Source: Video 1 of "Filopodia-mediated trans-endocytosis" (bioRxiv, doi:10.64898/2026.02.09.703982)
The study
The authors examine filopodia (thin, actin-rich protrusions) where neighbouring epithelial cells meet, using live light microscopy and electron microscopy. The main model is MCF10 DCIS.com, a human breast cell line modelling ductal carcinoma in situ.

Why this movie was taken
It is part of the basic description of actin at basolateral cell-cell interfaces in living, confluent DCIS.com cells. No drug or knockdown is described. All cells express lifeact-RFP, which labels F-actin and is shown in greyscale. Two parts play one after the other, with title cards. Part A: live structured illumination microscopy, a 1 µm thick volume shown as a maximum-intensity projection, restored with a trained denoising network (CSBDeep CARE). Part B: live Airyscan confocal imaging, a single z-plane. The last frame, apparently from Part B, has a 10 µm scale bar and a clock reading 50:00 (probably min:s; units not printed). The frame interval is not stated.

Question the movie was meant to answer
How do actin-rich structures at the contacts between neighbouring cells behave over time, if they change at all?

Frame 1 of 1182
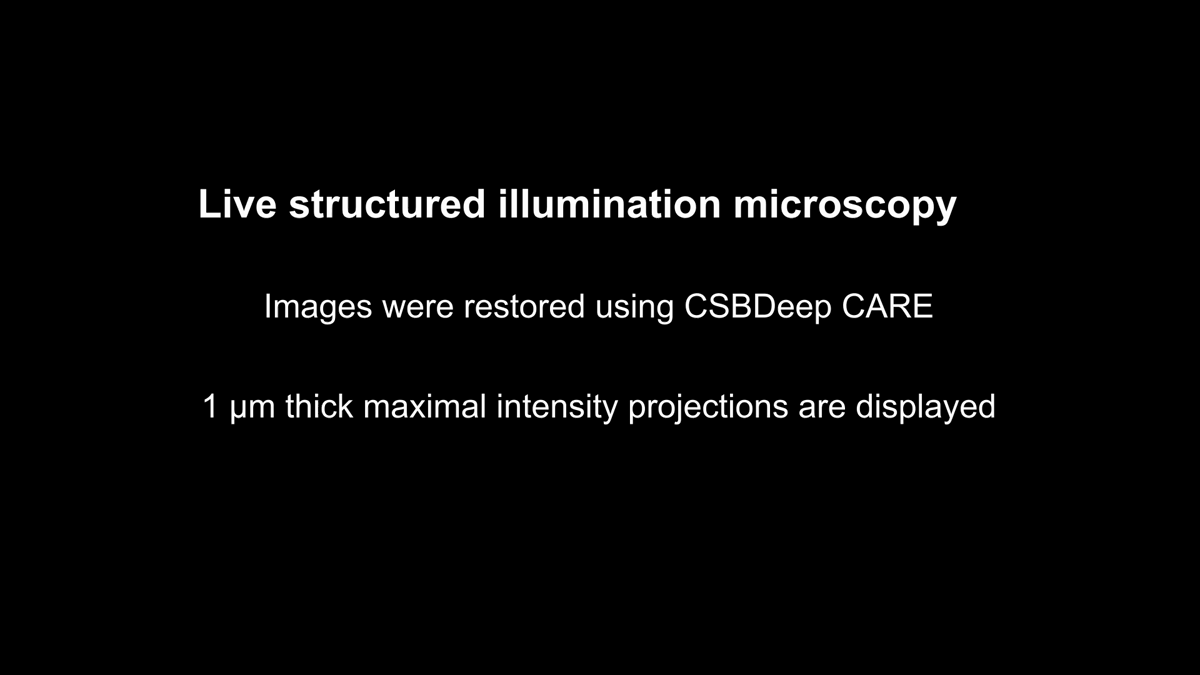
The system is a confluent sheet of MCF10 DCIS.com cells, a human breast line modelling carcinoma still confined to the duct, in which every cell presses its sides against its neighbours. In epithelia generally, E-cadherin holds these contacts together and, through catenins, couples to cortical actin, while myosin II pulls on that actin. Below the apical junctions, the basolateral membranes are often less tightly sealed, leaving room for either cell to push out filopodia: bundles of parallel filaments that formins or Ena/VASP elongate at the tip, fascin crosslinks, and retrograde flow and disassembly shorten. The balance of these activities decides whether a protrusion grows, persists or withdraws.

The experiment asks which regime holds at undisturbed contacts: static actin bridges, or structures that are continually rebuilt. Lifeact-RFP reports F-actin but neither membrane nor cadherin, and because all cells carry it, assigning a protrusion to one cell or its neighbour may be difficult.

No cells are visible yet; this opening card only announces the live structured illumination part, so the state of the contacts is still unknown. The 1 µm projection it describes will flatten protrusions at different heights together, so apparent crossing or overlap of filaments need not mean that they touch.

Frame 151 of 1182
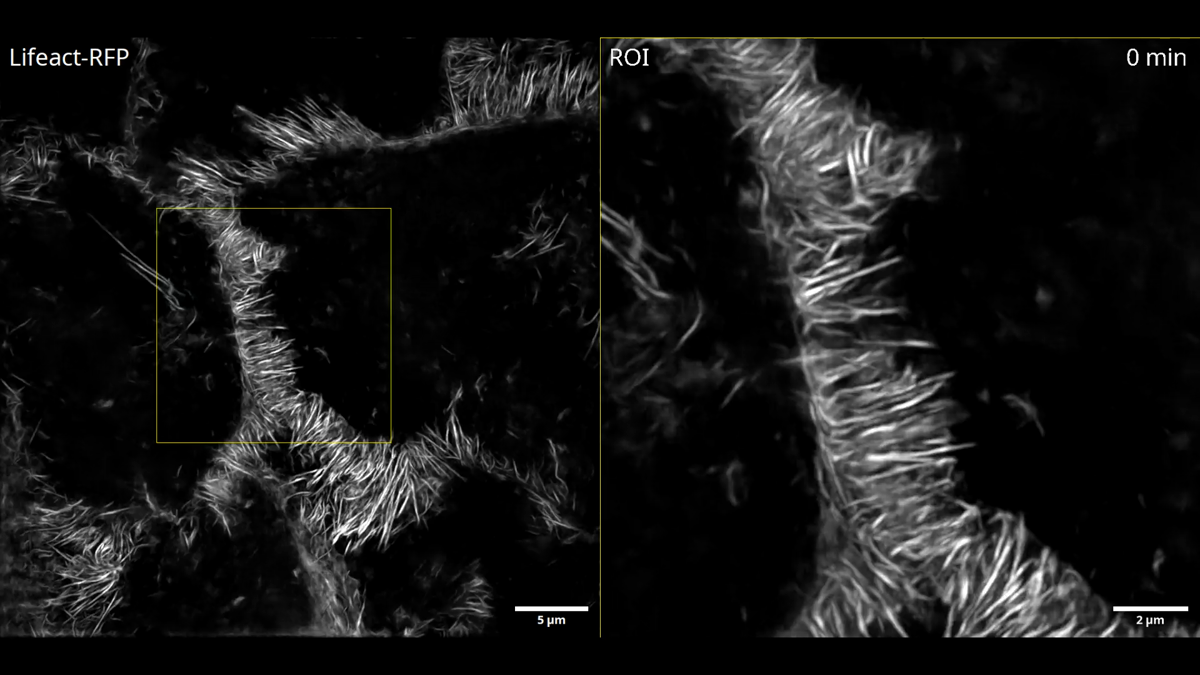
The cells invest much of the F-actin visible in this slice in their shared borders: along most contacts, lifeact-RFP marks dense rows of thin bundles lying side by side and mostly crosswise to the border. In the enlarged contact they are roughly 2-4 µm long, fitting fascin-type filopodial bundles better than contractile cables running along a junction. The interiors are comparatively actin-poor here.

The array is lopsided. Bundles start at a fairly smooth actin line on one side and end raggedly on the other, so one cell is probably pushing filopodia over, under or into its neighbour. Bundles from both cells could also interleave, which a shared label cannot resolve, and retraction fibres remain possible until movement is seen. Bundles tangle at the upper end of this contact and fan out near the lower multicellular corner, perhaps because borders converge or bend there.

This is time zero, so order is established but turnover is not.

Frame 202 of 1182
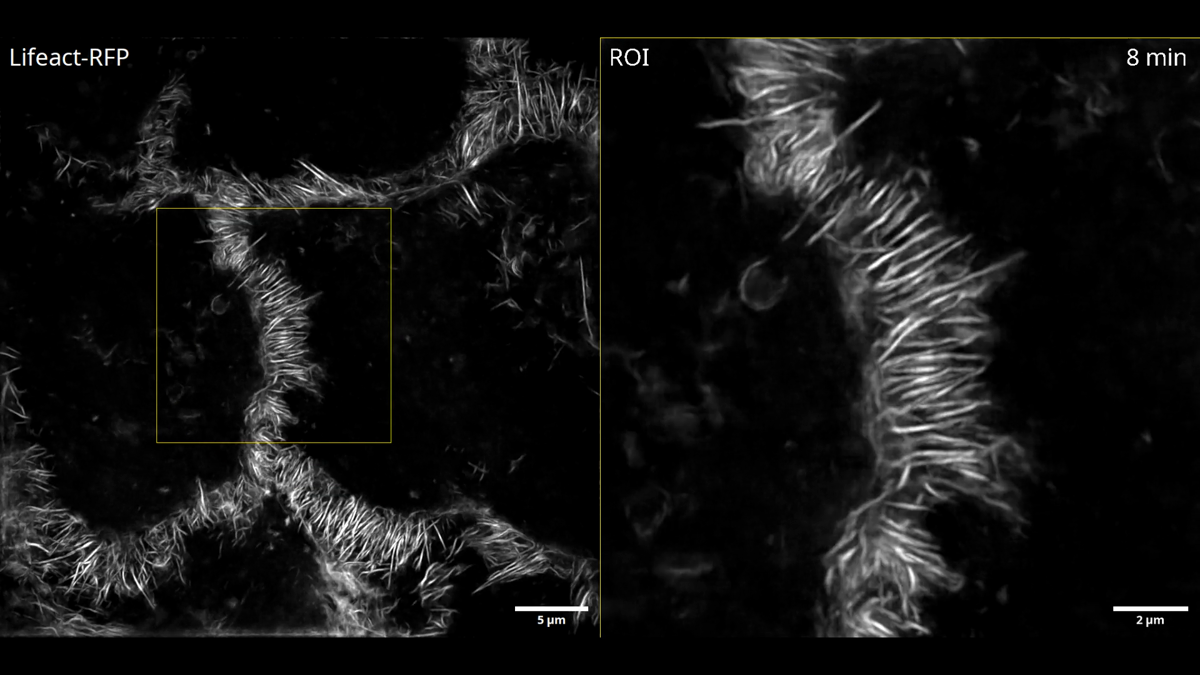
The contact behaves as a lasting array of short-lived parts. Over 8 min the cells keep a dense crosswise row about 2-4 µm wide, yet its bundles rearrange so much between views 1-2 min apart that few can be followed. Static bridges are therefore unlikely, and so are purely passive retraction fibres. Probably new bundles polymerise as others disassemble or pivot, though growth and tilting are hard to separate here.

The lopsidedness largely persists, but not strictly: around 3-4 min a long straight bundle near the lower corner crosses the smooth actin line into the opposite cell and is gone by 7 min. Both neighbours may thus contribute filopodia.

The border itself remodels: the upper tangle becomes an orderly row, the contact bows, and the corner shifts a few micrometres, perhaps through uneven cortical tension or cell movement; drift could add to the shift but not the bending. Transient actin rings in the left-hand cell could be macropinocytic or ruffle-like structures.

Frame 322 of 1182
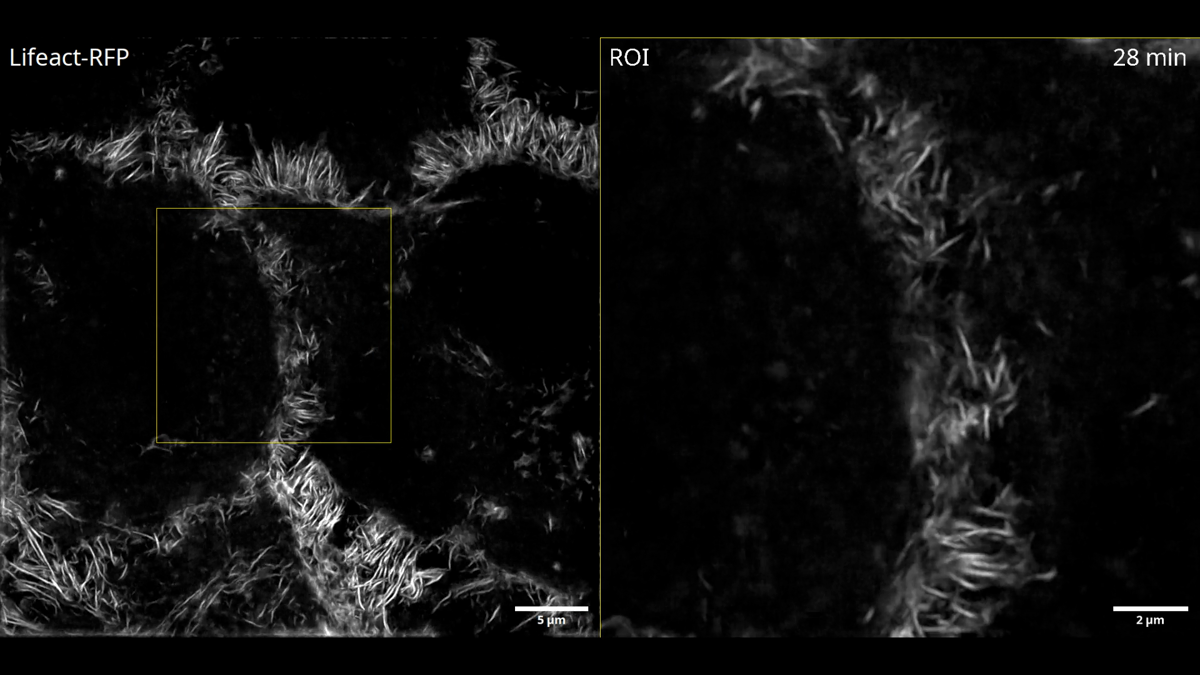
The two cells no longer keep a continuous filopodial array along the enlarged contact, so assembly is probably lagging behind disassembly there. At 12 min the row is still dense, with one bundle reaching well beyond its neighbours. It loosens by 18 min, and a gap about 2 µm long opens mid-contact at 19-20 min. New bundles refill that gap by 25 min, some splayed far into the right-hand cell, but another opens just above it, and by 28 min only patches of mostly shorter, more oblique bundles remain, with the most orderly cluster near the lower corner. My "lasting array" was therefore too strong: here the array itself waxes and wanes.

Actin signal along this contact falls to about half while the whole field loses only about a tenth, so bleaching cannot explain the loss. Nucleators or membrane anchoring may be regulated contact by contact, but this border could also be tilting out of the 1 µm slice. The faint cortical line on the left persists.

Depth does matter nearby: at the right of the field, an actin-poor oval profile ringed by bundles appears by 20 min, widens, and by 28 min has lost most of its lower rim. A rounded cell end moving into the slice would explain this better than sudden assembly around a circle.

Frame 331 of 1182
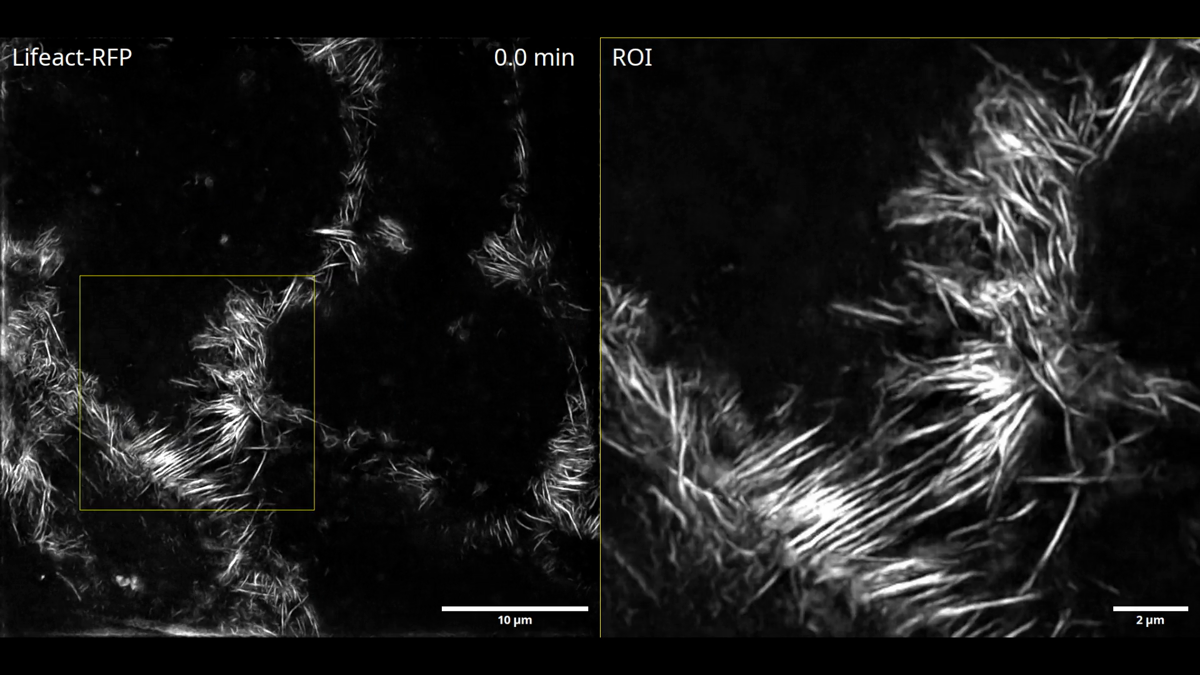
At the first contact, the cells end the sequence still rebuilding filopodia in patches: from 28 to 29 min the upper bundles regroup into a short row and the middle ones splay into a fan, while the gap between them stays open. Turnover therefore continues even where the array is sparse, so thinning does not mean the border has gone quiet.

The movie then moves to other cells, at a new time zero, so the denser actin is not recovery of the first contact. Here neighbours form two brushes with bright, crowded bases that point toward each other, joined by near-parallel bundles, some apparently spanning more than 5 µm. Opposed filopodia from two cells probably interdigitate there, though end-to-end overlap, single long bundles or tensed retraction fibres could look alike. Elsewhere in this field the cells line their contacts unevenly: the far-left border is densely fringed and compact clusters stand along the far-right one, while the contacts between carry only thin, sparse bundles. This fits contact-by-contact variation, although differing border tilt could contribute.

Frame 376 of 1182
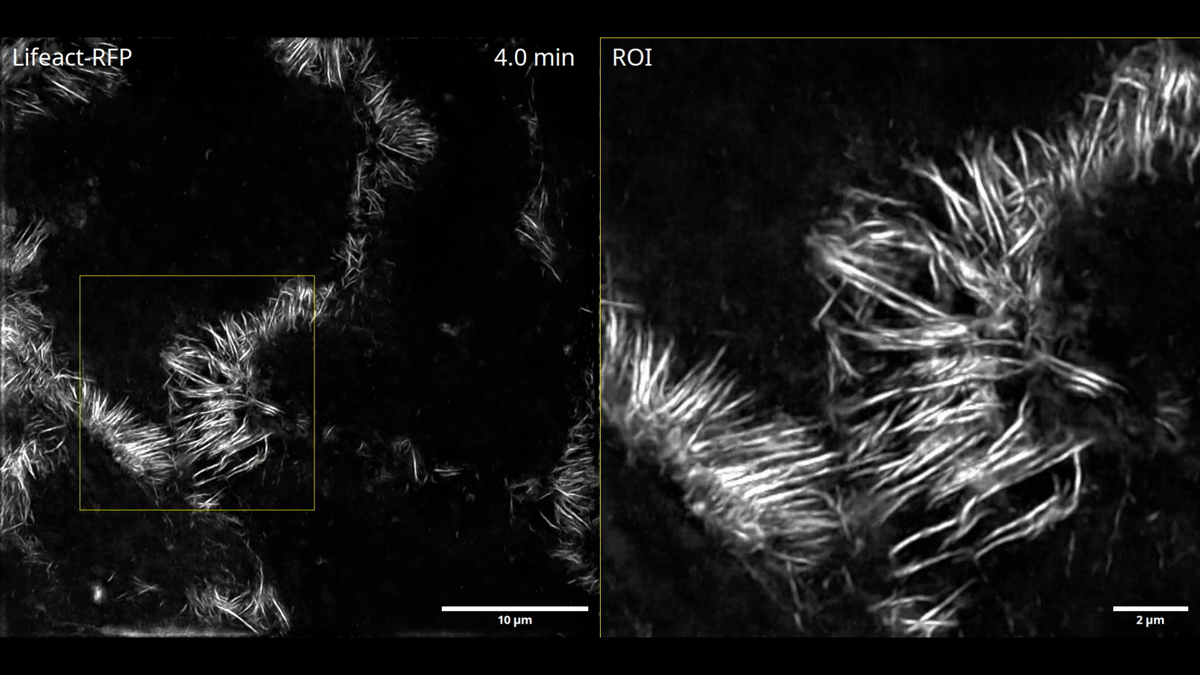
The cells resolve the bridged zone into two distinct filopodial arrays within 4 min. The near-parallel bundles still run between the brushes at 1-2 min, become disordered by 3 min, and by 4 min end on either side of a narrow actin-poor seam, with only a few still crossing. This favours my earlier reading of opposed, overlapping filopodia over single long bridges. Tip disassembly, retrograde flow or sideways pivoting could have opened the seam, and the overlap may persist outside this slice. Several long bundles beside it are wavy, so those at least are not taut retraction fibres.

Order is also rebuilt quickly: the tangled upper border becomes a regular comb, perhaps as membrane confinement aligns growing bundles. In the same period, a contact higher up gains a broad fan while the clusters along the far-right border and a thin neighbouring contact fade. Arrays thus strengthen and weaken locally, although focus or border tilt may contribute to the fading.

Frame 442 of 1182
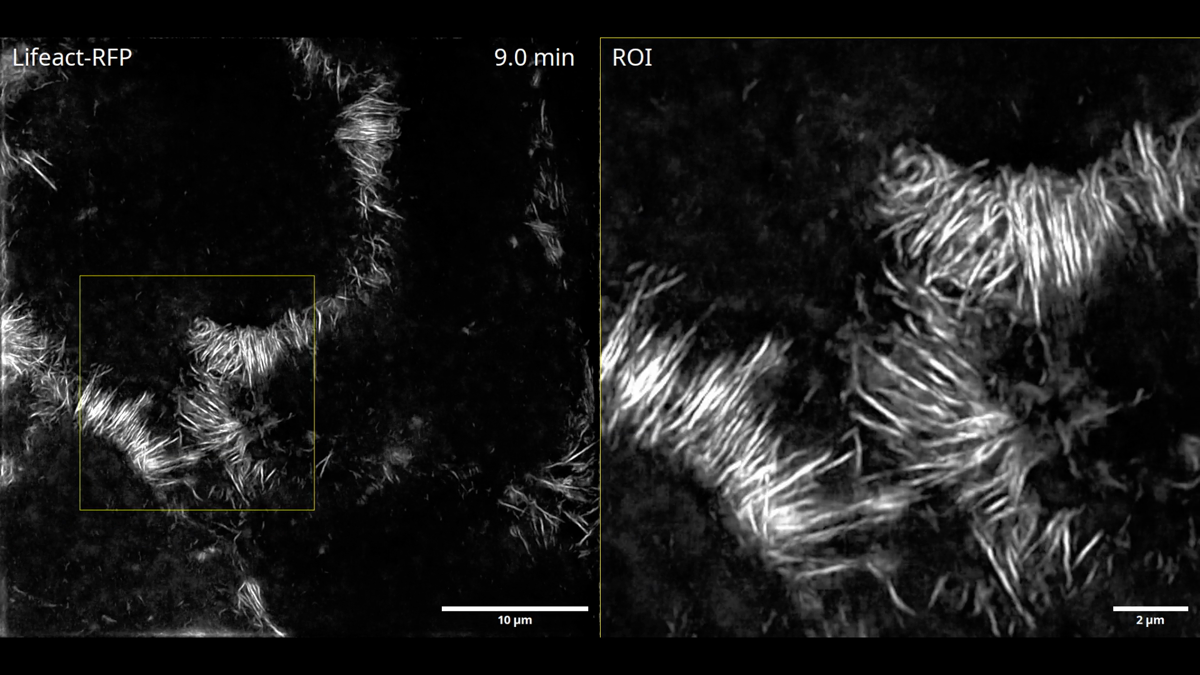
The cells take the enlarged array apart and rebuild it as separate modules. From 4 to 7.5 min the right-hand bundles form one broad fan ending along a curved edge; by 8.5 min this has split, and at 9 min a dense, near-parallel comb sits above a smaller fan converging on a patch of diffuse, irregular actin. That patch may be a site of nucleation or of disassembly; lifeact cannot distinguish them.

The opposite comb persists throughout while its bundles change, and by 9 min its lower end sends bundles about 3-4 µm long toward the fan, so the seam is temporary. The widening actin-poor wedge opens toward the upper cell's interior. This weakens my interdigitation reading: both arrays may instead flank that third cell.

Along the upper contact, the splayed fan also becomes a compact parallel row as the contact shifts roughly 3 µm, suggesting that bundle alignment and border shape change together. Bundles at the far-left contacts thin.

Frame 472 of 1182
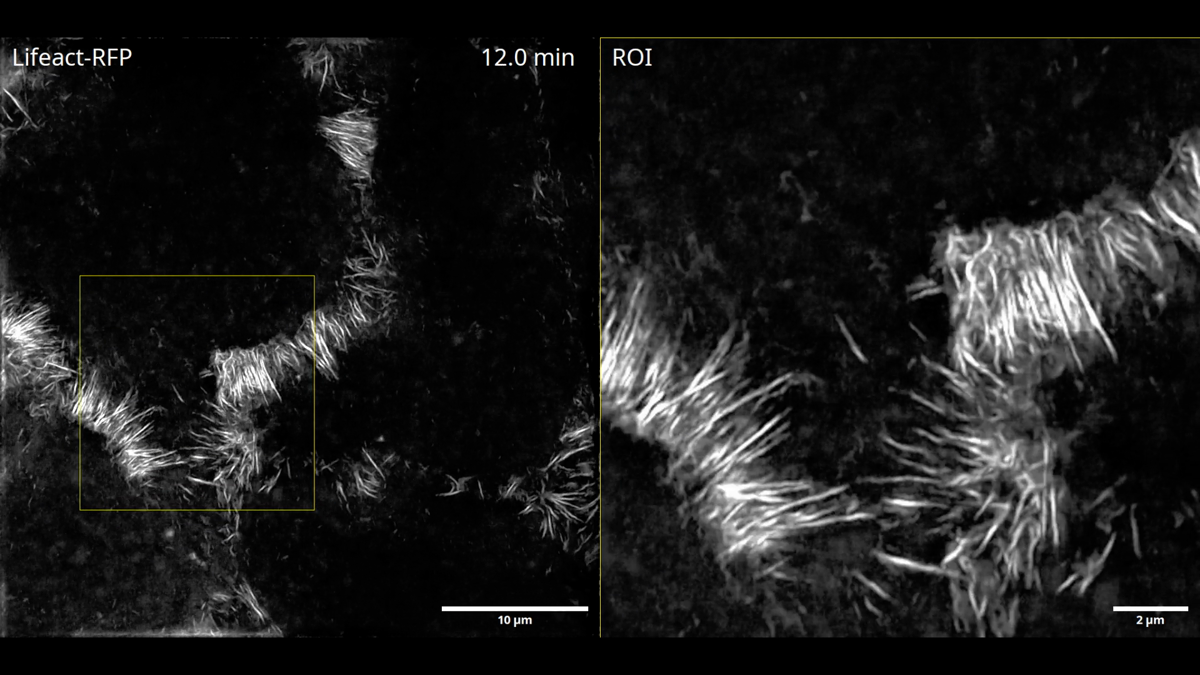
The cells keep making and breaking filopodial overlap across the actin-poor wedge. Bundles from the two flanking arrays meet near the bottom, forming apparently continuous tracks several micrometres long at 10.5-11 min, but by 12 min only sparse tips approach or overlap. Reversible contact partly restores my interdigitation reading, though only there, and shared labelling still cannot show whether membranes touch.

The diffuse patch looks more like an anchoring or assembly site than pure disassembly. At 10.5 min it carries a submicrometre actin loop where bundles join from several directions; the loop is soon gone, yet bundles still fan from there at 12 min, fewer and more splayed.

The upper comb's crisscrossed, rounded end withdraws about 1.5 µm and becomes a squared, near-parallel block. A thin bundle about 3 µm long extends from it over the upper cell at 9.5-10 min, appears detached at 10.5-11 min and is gone by 11.5 min, so its base probably left the slice, though severing is possible.

Elsewhere, clusters reappear along the thin contact at lower right while the upper part of the far-right border nearly empties, so regulation is probably local, although focus could contribute.

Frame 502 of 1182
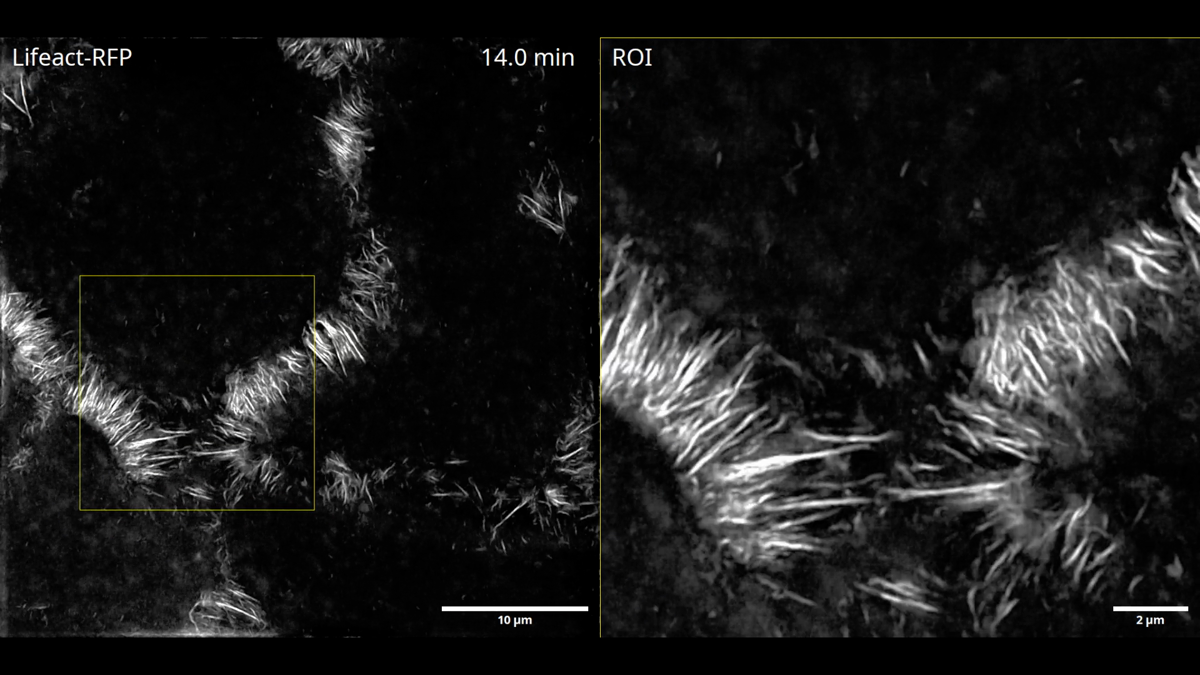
The cells rebuild the lower end of the wedge with fewer, longer filopodia. The right-hand fan thins from about ten splayed bundles to a short oblique cluster and, by 13.5 min, one straight bundle about 4 µm long rooted in the diffuse actin patch. From the opposite comb, comparatively blunt there at 13.5 min, bundles reach 4 µm or more by 14 min, bringing their tips alongside it. A gain of roughly 1-1.5 µm in half a minute suits filopodial elongation, though pivoting into the slice could look similar. The patch again anchors bundles, while the near-vertical tract below it breaks into short, separate groups.

The upper comb loses its squared, parallel end: its corner withdraws about 1 µm and its bundles become shorter, wavier and crossed, so alignment is as temporary as the bundles.

At the far-right border, nearly empty at 12 min, a compact cluster of crossed bundles builds up by 14 min. Thinned contacts can therefore apparently restart assembly at discrete sites, although local tilt remains possible.

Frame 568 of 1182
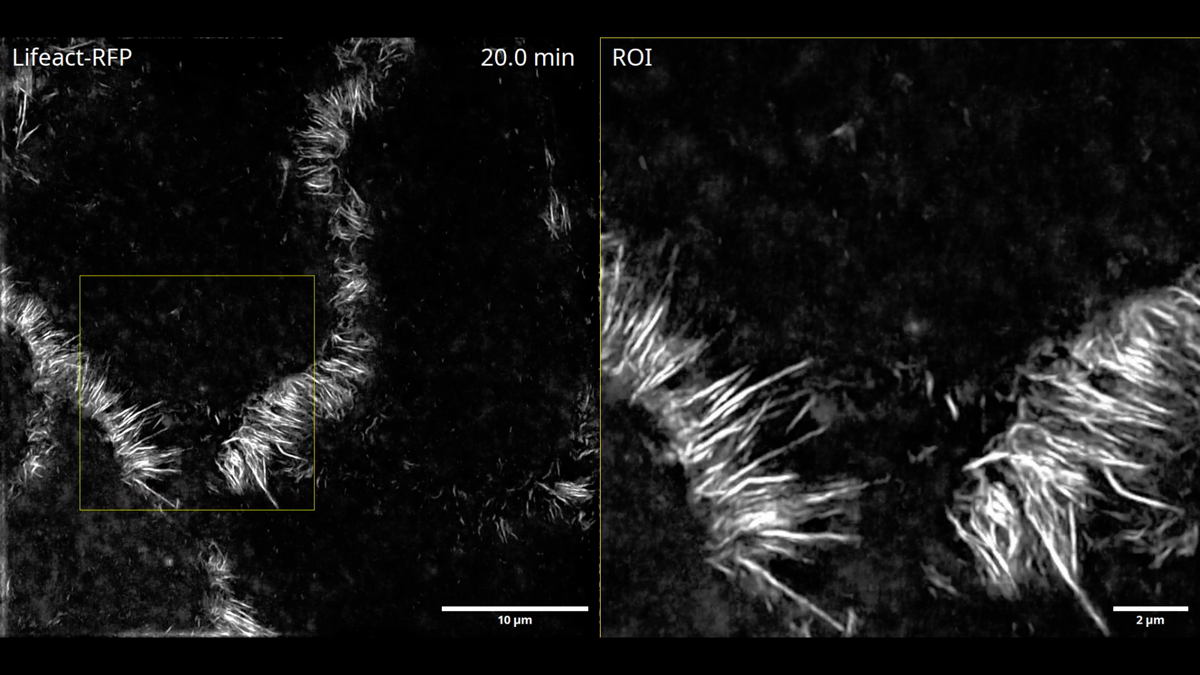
The cells join the two flanking arrays briefly, then part them while both stay dense, so overlap is lost without a general loss of assembly. From 14.5 to 16 min, bundles cross the lower wedge in apparently continuous tracks over 4 µm long. By 17 min only tips approach, and by 18-20 min a gap of about 2 µm separates the arrays, narrowed briefly by one faint bundle. This again suits reversible overlap, but lifeact cannot show whether the bundles adhere or who owns them.

The right-hand modules merge into one broad, nearly continuous comb by 18-19 min. Its lowest bundles turn from almost horizontal at 17 min to steeply downward at 19 min, then splay, one reaching about 3-4 µm, by 20 min. Pivoting, replacement or both could do this, probably as the border reshapes. The diffuse patch is no longer distinct, so it was at most a temporary anchoring site.

The upper contact bows about 2 µm and fills a former gap with small clusters, while the thin lower-right contact becomes sparser. Bleaching alone cannot explain such opposite changes, though focus might contribute.

